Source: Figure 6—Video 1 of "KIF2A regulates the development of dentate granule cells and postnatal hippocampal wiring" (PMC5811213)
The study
KIF2A is an ATP-dependent microtubule destabilizer. The authors use tamoxifen-inducible Kif2a conditional knockout mice to ask what KIF2A does in the postnatal hippocampus, in living mice, in brain sections and in cultured neurons.

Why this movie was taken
It is the wild-type control, to be compared with a similar recording of a knockout cell. Granule cells were dissociated from the dentate gyrus of mice at postnatal day 5 and grown on poly-L-lysine and laminin; most cells in such cultures are granule cells. Recording began at the end of day 2 in culture and lasted 8 h by the caption (the main text says 24 h). One greyscale panel that looks like transmitted light, with no fluorescent marker mentioned. No clock or scale bar is visible; frame interval is not given. Several cells are in view, and no label shows which one is the recorded cell. The red bar at the left edge is not explained.

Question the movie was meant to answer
How do the neurites and cell body of a wild-type granule cell behave over several hours in culture?

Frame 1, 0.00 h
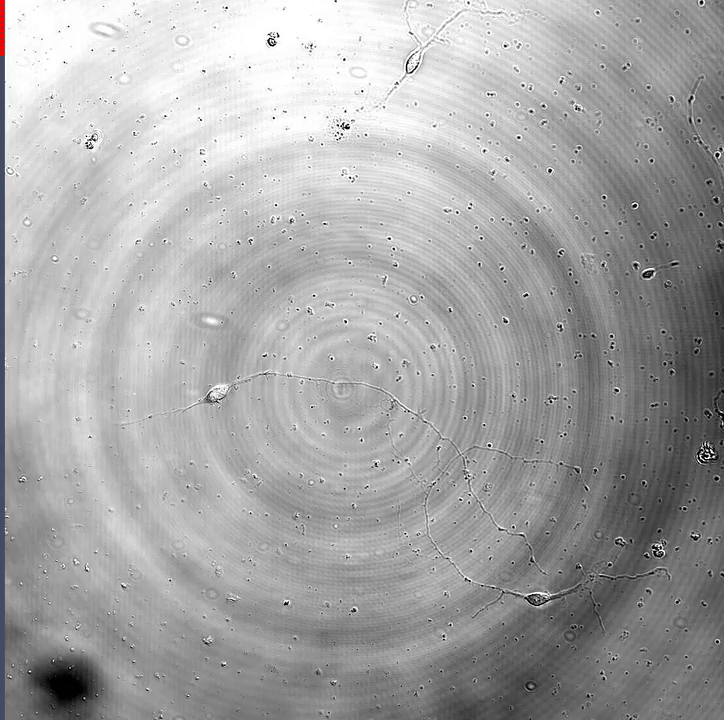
These sparse cells, probably mostly dentate granule neurons, have already broken symmetry by the end of day 2 in culture. The cell left of centre sends one long, thin process, probably its axon, past the middle of the field, where it gives off finer branches; a much shorter process leaves the opposite pole of its spindle-shaped body. The lower neuron has a similarly long process that curves up to cross its neighbour's, plus several short branched ones near the soma, perhaps future dendrites. The upper neuron also has processes at both poles, while a small cell to the right bears only a short stub, so polarization is not synchronous. Without a marker, axon and dendrite are inferred from length and shape alone.

In neurons generally, microtubules form the core of each neurite and carry its supplies, while actin-driven growth cones explore the laminin. Extension depends on polymerization outpacing disassembly, and KIF2A, which strips tubulin from microtubule ends, is known from other work to restrain collateral branches. With KIF2A intact here, the recording asks which processes extend, retract or persist, and whether the cell bodies stay put, as the baseline for the knockout. One frame shows the arbor already built, but not its dynamics.

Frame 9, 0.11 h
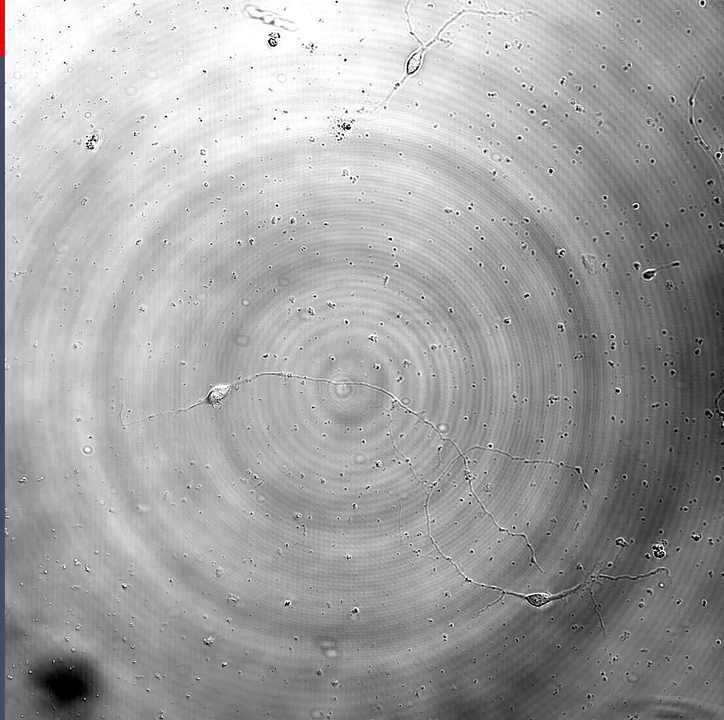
The neurons are remodelling the ends and flanks of their processes while the arbor as a whole holds. At the tip of the left neuron's shorter process, a fine filament now projects sharply sideways. The growth cone is probably testing a new direction with actin-based protrusions, and nothing yet shows that microtubules have followed to make it a lasting branch. The upper neuron's distal branch also appears to reach slightly farther.

On the left neuron's presumed axon, a small thickening has shifted a little farther from the soma. It could be an actin-rich, growth-cone-like wave, which other cultured hippocampal neurons send down their axons, or a packet of transported material; transmitted light cannot separate these.

The somata have not moved and the long shafts keep their course, as expected if adhesion to laminin and a stable microtubule core anchor them. This is too short an interval to judge net growth.

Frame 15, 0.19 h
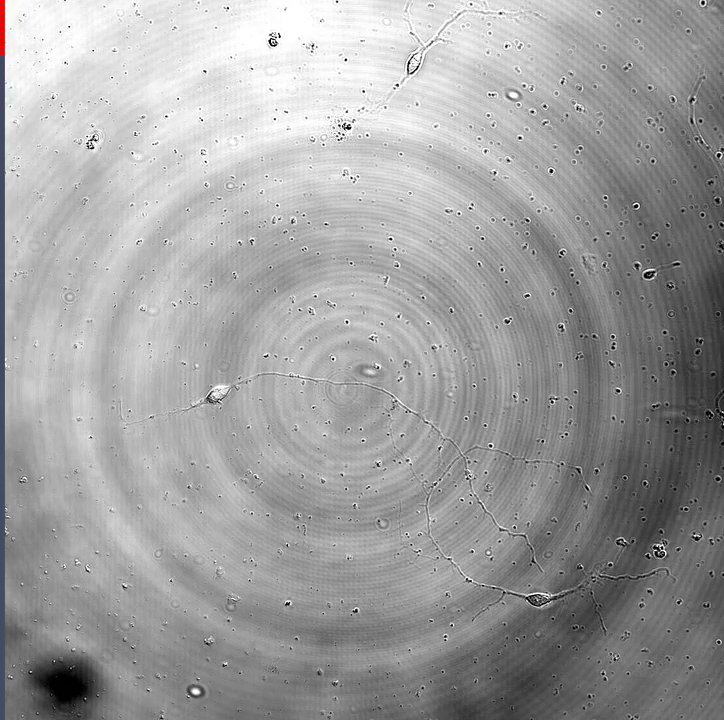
The neurons keep exploring at their tips and flanks while their main shafts hold, so change is still confined to small protrusions. The lower neuron's short process on the axon side of its soma now reaches slightly farther and looks more distinct. The sideways filament at the left neuron's shorter process has persisted rather than collapsing. Persistence makes this filament a better candidate for a new growth direction, although whether microtubules have entered it remains unknown.

Along the left neuron's presumed axon, short side spikes lengthen and shrink within minutes just before the crossing, without becoming branches. This pace fits actin-based filopodia. In neurons generally, only those invaded by microtubules tend to become collaterals, a step KIF2A could limit here, though this movie cannot show it. The thickening nearer the soma has edged a little farther outward and looks less bulky, which still fits either a growth-cone-like wave or transported material. The somata remain anchored.

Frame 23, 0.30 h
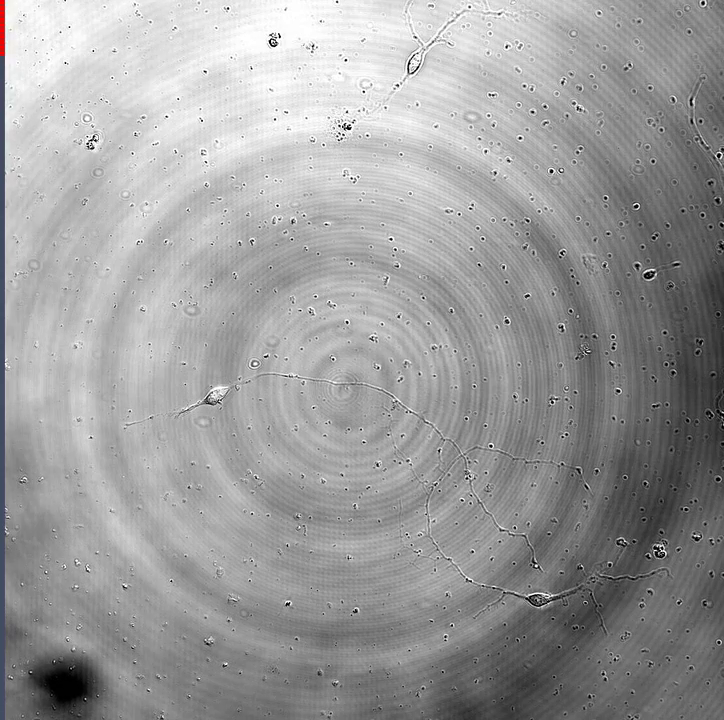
The left neuron has withdrawn the sideways filament at the end of its shorter process, leaving the tip nearly straight. That weakens my earlier suggestion that it might set a new growth direction. Actin-based protrusions in growth cones usually collapse unless adhesion and incoming microtubules stabilize them, and this one probably failed that step, though a role for KIF2A cannot be read from its loss.

Nearer the soma, the same process has become fuller, with short spikes splaying from the thickened part. The cell body tapers farther into it but has barely moved. Cytoplasm or membrane may be shifting into the process, perhaps as the start of another growth-cone-like wave; whether the thickening travels outward will test this.

A compact dark swelling now sits at the end of the left neuron's presumed axon. It could be a rounded-up growth cone or a settled particle. The main shafts and crossing are unchanged, so remodelling remains local.

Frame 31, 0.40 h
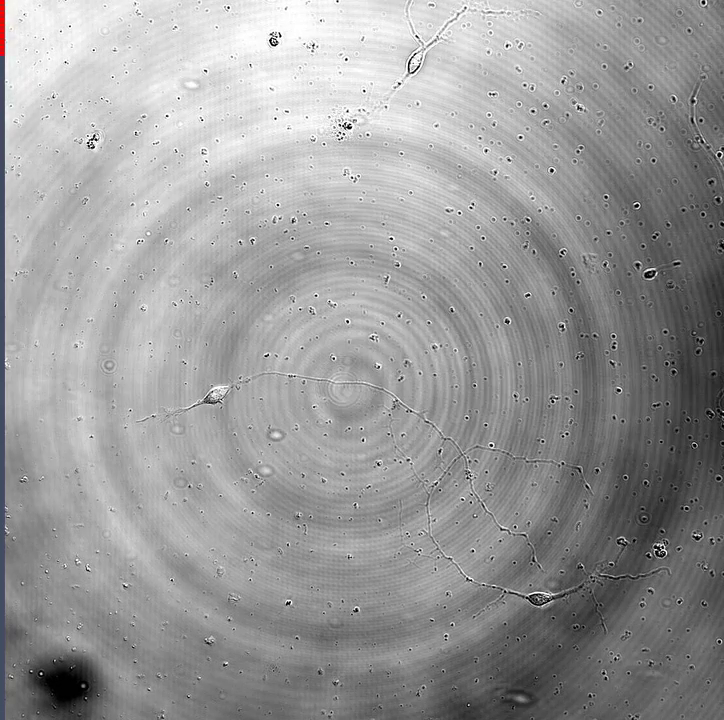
The left neuron is moving the thickened, spiky part of its shorter process outward while pulling in the tip beyond it. The splayed spikes now sit farther from the soma, leaving a smoother, tapered stretch behind, and the thin end has shortened slightly. This outward travel supports the growth-cone-like wave I proposed. In other cultured hippocampal neurons, such waves carry actin and associated proteins toward the tip, which often retracts to meet them. Whether they bring a burst of net extension is disputed: one study reports it (PMC4805541), while another finds only cycles of retraction and regrowth (PMC5741660). Whether this tip regrows on arrival is the next test; simple withdrawal of the distal segment remains possible.

The dark swelling at the end of the presumed axon has gone while the axon end stayed put, so it was probably a passing particle or a growth cone that flattened again, not a lasting change. The thickening along that axon has barely moved. Somata and main shafts hold, so the neuron is reshaping a minor process without disturbing its established polarity.

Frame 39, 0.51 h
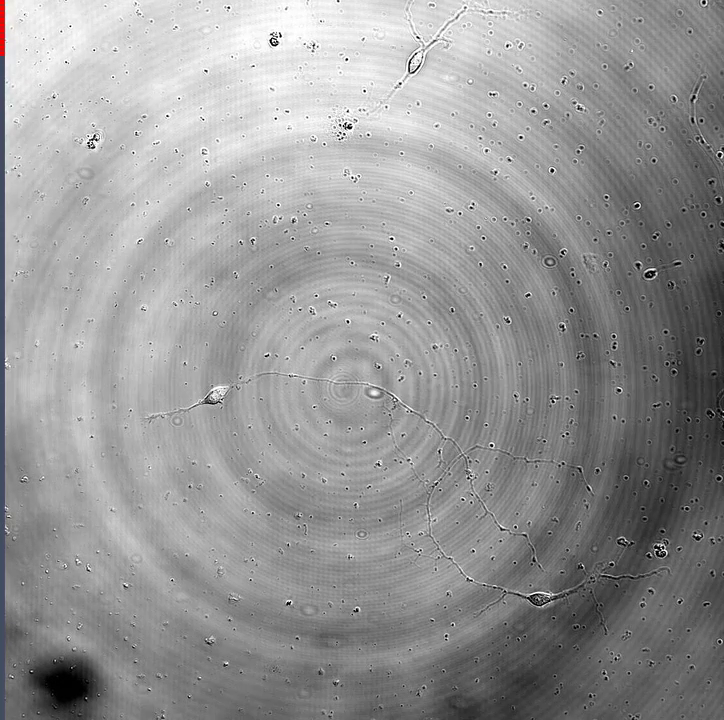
The left neuron has merged the spiky thickening of its shorter process with the retreating tip. The spikes moved outward over several minutes while the tip withdrew to meet them, and the process now ends nearer the soma in one splayed, irregular growth cone, with a fuller shaft behind it. This meeting fits the growth-cone-like wave: in cultured hippocampal neurons the growth cone retracts toward an arriving actin wave, merges with it and then advances (PMC5741660). No regrowth has followed yet, so withdrawal for another reason is not excluded; any microtubule change underneath remains unseen.

On the same neuron's presumed axon, the side twig just before the crossing has persisted and now joins the shaft more clearly. That makes it a better collateral candidate than the earlier flickering spikes, though it has barely lengthened. The bright body beside the axon is out-of-focus floating material, not a swelling.

The axon shafts, their crossing and the somata hold, so the neuron still confines its turnover to thin, peripheral parts.

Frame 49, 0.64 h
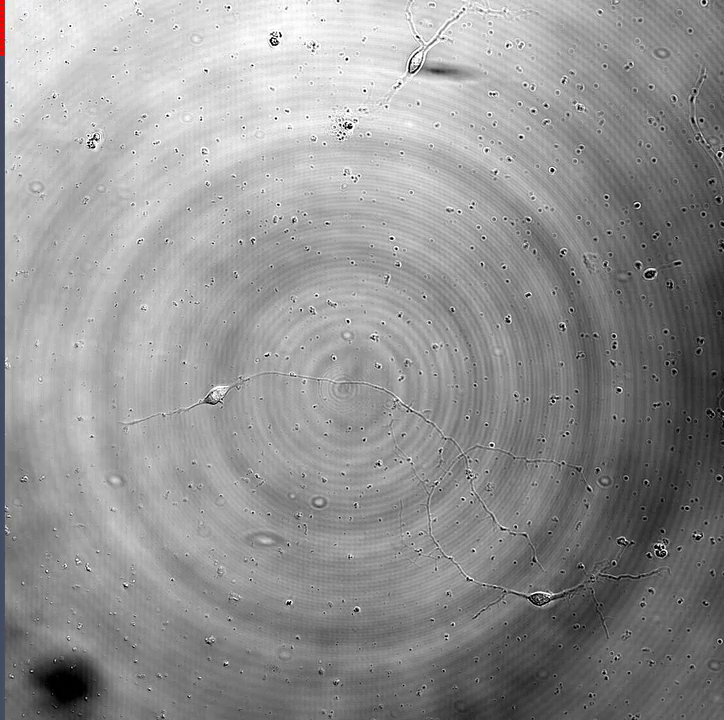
The left neuron has reversed the retraction of its shorter process and is now extending it quickly. The tip moves steadily away from the soma, with most of the gain made before the last few minutes, and the process ends roughly a third longer as a thin, fairly straight shaft with a small, slightly splayed end. This is the regrowth that was missing earlier, so simple withdrawal now looks less likely, and the sequence of outward-moving spikes, tip retraction and then extension fits a growth-cone-like wave. The wave probably delivered actin and membrane to the tip; microtubules would have to follow to make the gain last. A spontaneous restart of the growth cone remains possible.

The lower neuron's thin descending branch also reaches slightly farther. The presumed axons, their crossing and the somata hold, so the left neuron still lengthens and shortens its minor process without losing its polarity. The dark streak beside the upper soma is passing out-of-focus material, not a new process.

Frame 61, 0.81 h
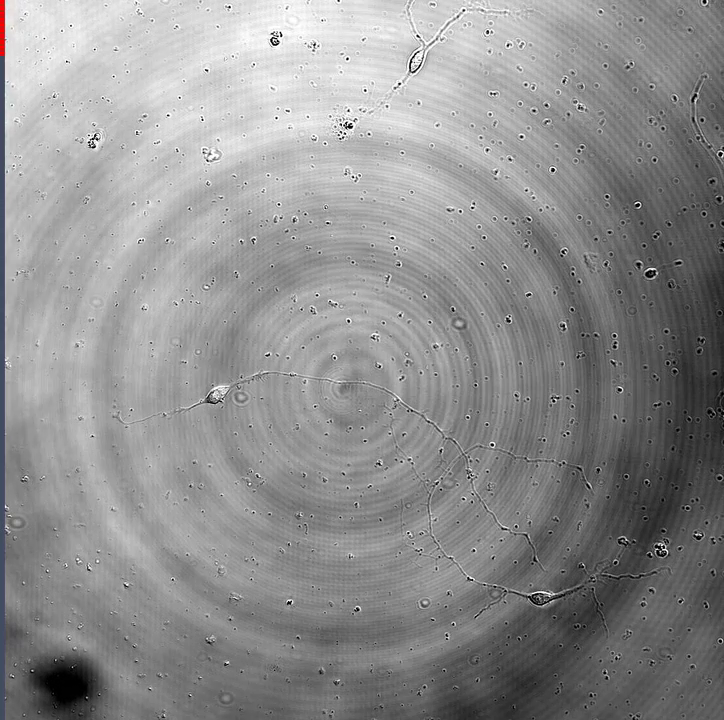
The left neuron has slowed the extension of its shorter process and turned the tip. Past the point reached earlier, the end now bends sharply to one side in a short hook, with only a small further gain in length. The growth cone is probably steering by new actin-based protrusion and adhesion. The regained shaft has not collapsed, which would fit microtubules having followed the tip, though they cannot be seen here.

On the opposite side of the soma, a spiky, thickened patch has moved outward along the first stretch of the presumed axon, from beside the cell body toward the bend. This looks like another growth-cone-like wave, now in the axon, so the neuron may feed actin and membrane to both poles at different times. Bulk transport remains possible; the spikes favour actin-based protrusion.

The far axon branches, their crossing and the somata hold, so remodelling still leaves the established layout intact.

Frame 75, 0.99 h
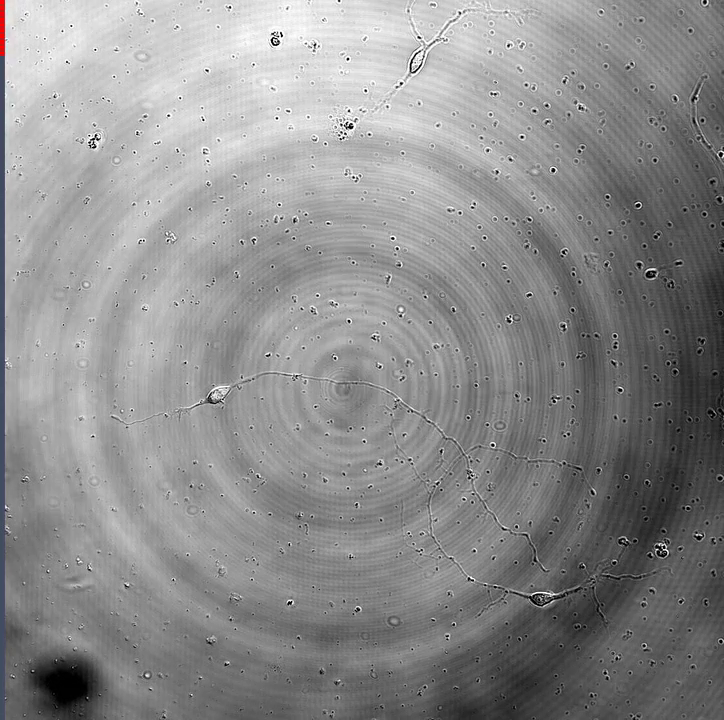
The left neuron is carrying its axonal thickening farther outward and starting a similar spiky patch on the opposite, shorter process. The axonal patch has rounded the first bend and become compact, leaving a smoother shaft behind it. Its continued outward travel supports a growth-cone-like wave, though bulk transport is still possible and the patch now overlaps a spot where a small particle already sat, so its exact front is uncertain.

On the shorter process, fine spikes now splay from a thickening a little way from the soma. This may be a second wave; outward travel followed by tip growth would be the test. Meanwhile the hooked tip has partly opened into a thicker, oblique end with little net gain, so the growth cone has kept its turn while pausing.

The upper neuron's distal branch has also splayed into several fine filaments, probably actin-based exploration. The somata and main shafts hold.

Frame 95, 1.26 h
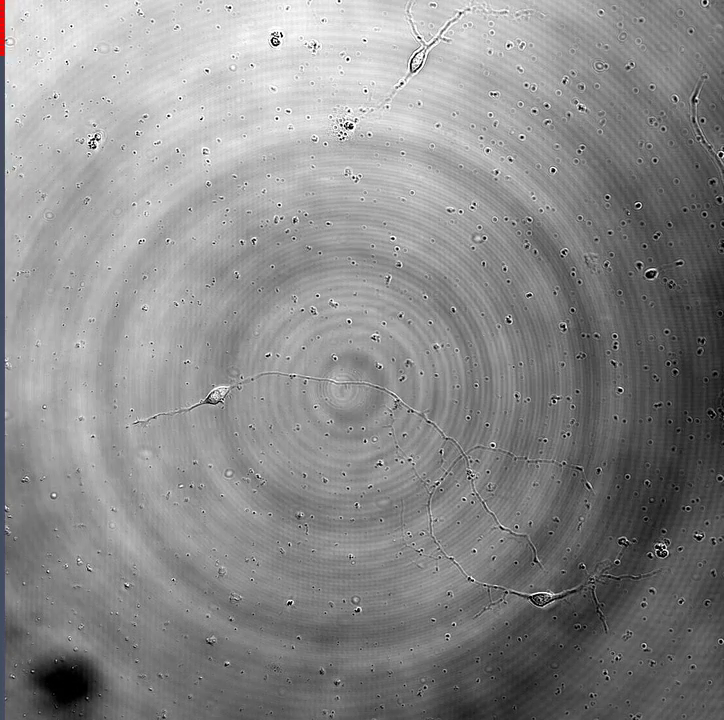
The left neuron is repeating its cycle in the shorter process: the spiky thickening that had just formed near the soma moves outward and the tip pulls back to meet it. The hooked end holds at first, then is withdrawn within about ten minutes, so that the process loses over a third of its length at about 1.2 h. In the last few minutes it has turned round and is already edging outward again, fuller toward its tip, with fine filaments splaying. The outward travel, the retraction and this first renewed advance match the earlier cycle, so the growth-cone-like wave now has better support; how far the tip regrows will complete the test. The lost hook shows that the earlier turn was not stabilized, perhaps because adhesion failed or microtubules withdrew.

On the axon, the compact patch stays put and fades. I probably mistook the settled particle partly for the wave's front, so its continued travel is unproven.

The lower neuron's descending branch lengthens slightly. Somata, axon shafts and crossing hold, so large length swings remain confined to the minor process.

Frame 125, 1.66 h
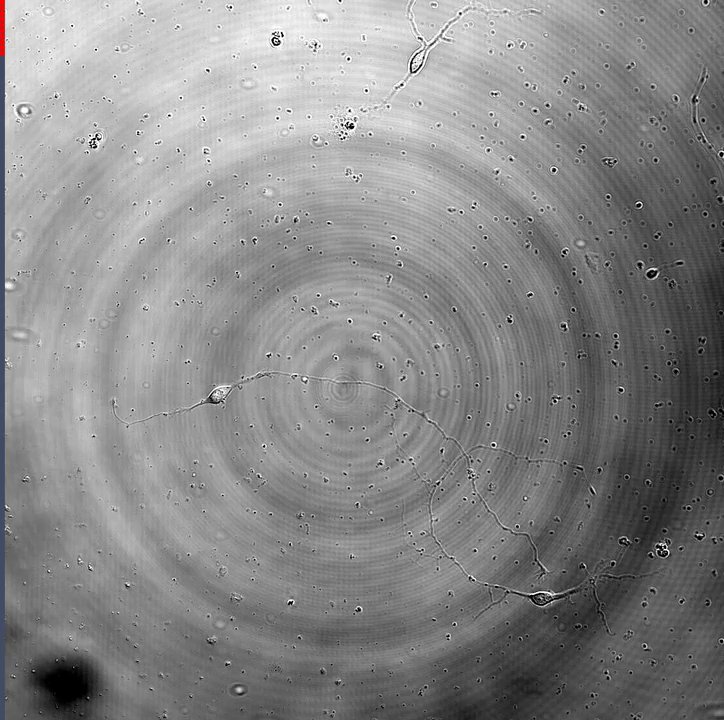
The left neuron completes the cycle in its shorter process: after the spiky thickening reached the end, the tip regrows, adding about half to the process length. A filament rises from the splayed tip, and the growth cone follows it, turning sharply and advancing along the new course while the shaft behind smooths and the bend stays put. This was the missing step of my wave test, so a growth-cone-like wave is now the best explanation for both cycles, although actin was not imaged. The tip again turned to the same side as the lost hook, perhaps reflecting local adhesion or a bias in the growth cone.

On the opposite pole, the first stretch of the presumed axon has thickened and roughened as far as its first bend, probably another wave starting outward. The far axon end has splayed and advanced slightly, too little to link to any wave. Somata and the axon crossing hold, so the large swings stay in the minor process.

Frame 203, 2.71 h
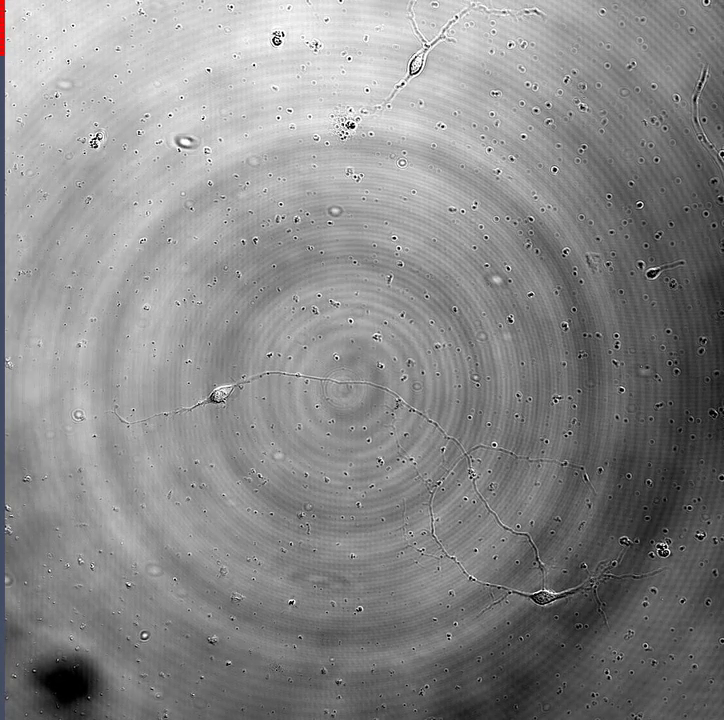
The left neuron runs a third full cycle in its shorter process. A spiky thickening leaves the soma and travels outward; as it nears the bend, the whole turned segment is withdrawn within about ten minutes, and a splayed growth cone then regrows from the bend. This time it follows the old turn only briefly before heading straight outward on a new line, holds that for about a quarter of an hour, and loses it, leaving a short turned stub. The repeat strengthens the wave explanation, while the lost segments suggest that neither course gained lasting adhesion or microtubule support.

The same neuron's axon reaches the lower neuron's soma early: its splayed growth cone closes the gap by about 1.9 h, then thins to a strand beneath a compact swelling, and by about 2.5 h lets go and draws back. Only at the end does a faint strand span the gap again. Touch in projection could mean adhesion or simple crossing, and gives no evidence of a synapse. Spiky patches pass the axon's first bend, but they stay far from the tip, so a wave causing this growth remains unproven.

The lower neuron's descending branch shortens slightly, and its axonal growth cone changes from a compact spindle to fine filaments. The somata stay anchored.

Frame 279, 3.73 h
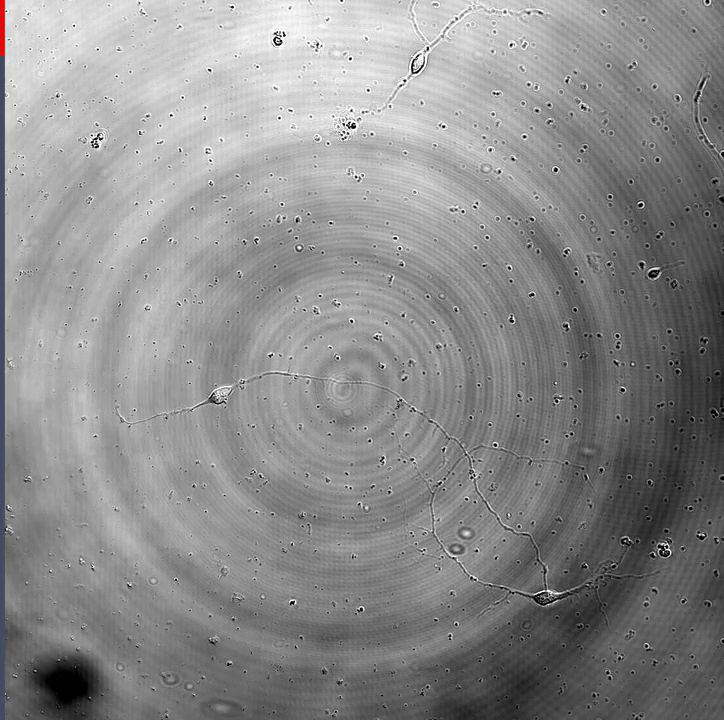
The left neuron runs its shorter process through another complete cycle. A spiky thickening leaves the soma, the tip withdraws past the bend to meet it by about 3.0 h, and a splayed growth cone then regrows over the next half hour, turning at the same place and to the same side. A weaker patch starts out late, and the tip begins to thicken and shorten. The process therefore ends little different from how it began because a whole retraction and regrowth lies between. That fits waves driving cycles without much net elongation, as reported in other hippocampal neurons (PMC5741660).

About half an hour after the first patch, another forms at the start of the presumed axon and moves round the first bend as the stretch behind it slims. This alternation supports growth-cone-like waves supplying both poles, although a settled particle beside the axon obscures the front.

The axon quickly firms its renewed contact with the lower neuron's soma and keeps it for about an hour without visibly growing past, which does not show a synapse. Its side twig just before the crossing begins to lengthen toward the lower neuron's axon, as a collateral might. The small right-hand cell's stub looks thinner, possibly from focus. The somata remain anchored.

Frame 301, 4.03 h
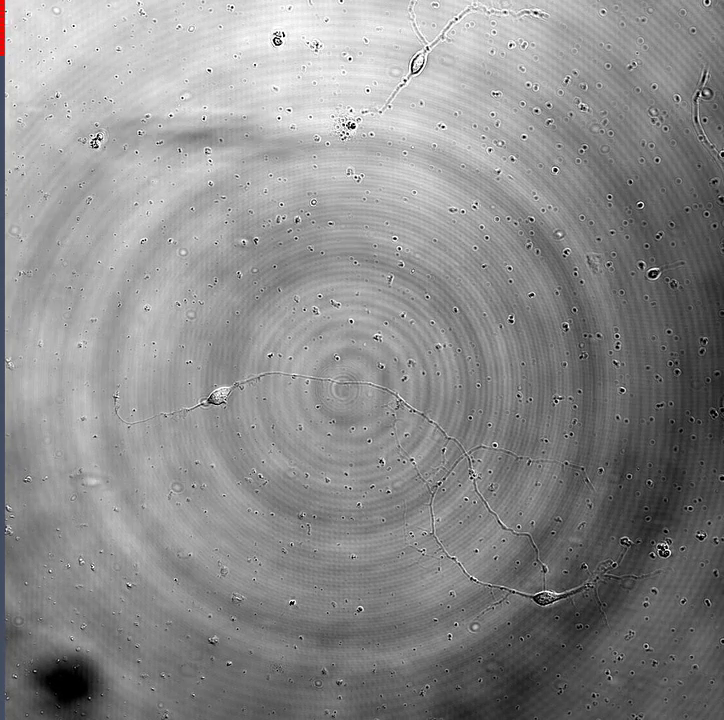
The left neuron shortens and then re-extends the turned end of its shorter process. The last patch runs outward along the shaft as the tip thickens and draws in, and for some minutes the shaft lifts off the bend and cuts the corner. It then settles back into the same bend while the tip regrows beyond its earlier reach, ending in a small irregular growth cone. The bend is therefore not firmly held, since it can detach; its return to the same spot suggests a local adhesive site, perhaps the settled particle it lies beside. This is a weaker version of the earlier cycles, with little tip loss. Fine spikes appear again nearer the soma, perhaps the next wave, and a spiky patch forms on the first stretch of the axon too.

The same neuron's axon has thinned where it meets the lower neuron's soma, leaving a compact swelling just short of it. The contact is probably held by a thin strand while the growth cone or cytoplasm draws back, although a particle on the shaft could look similar. That makes lasting adhesion less certain. Somata and the axon crossing remain in place.

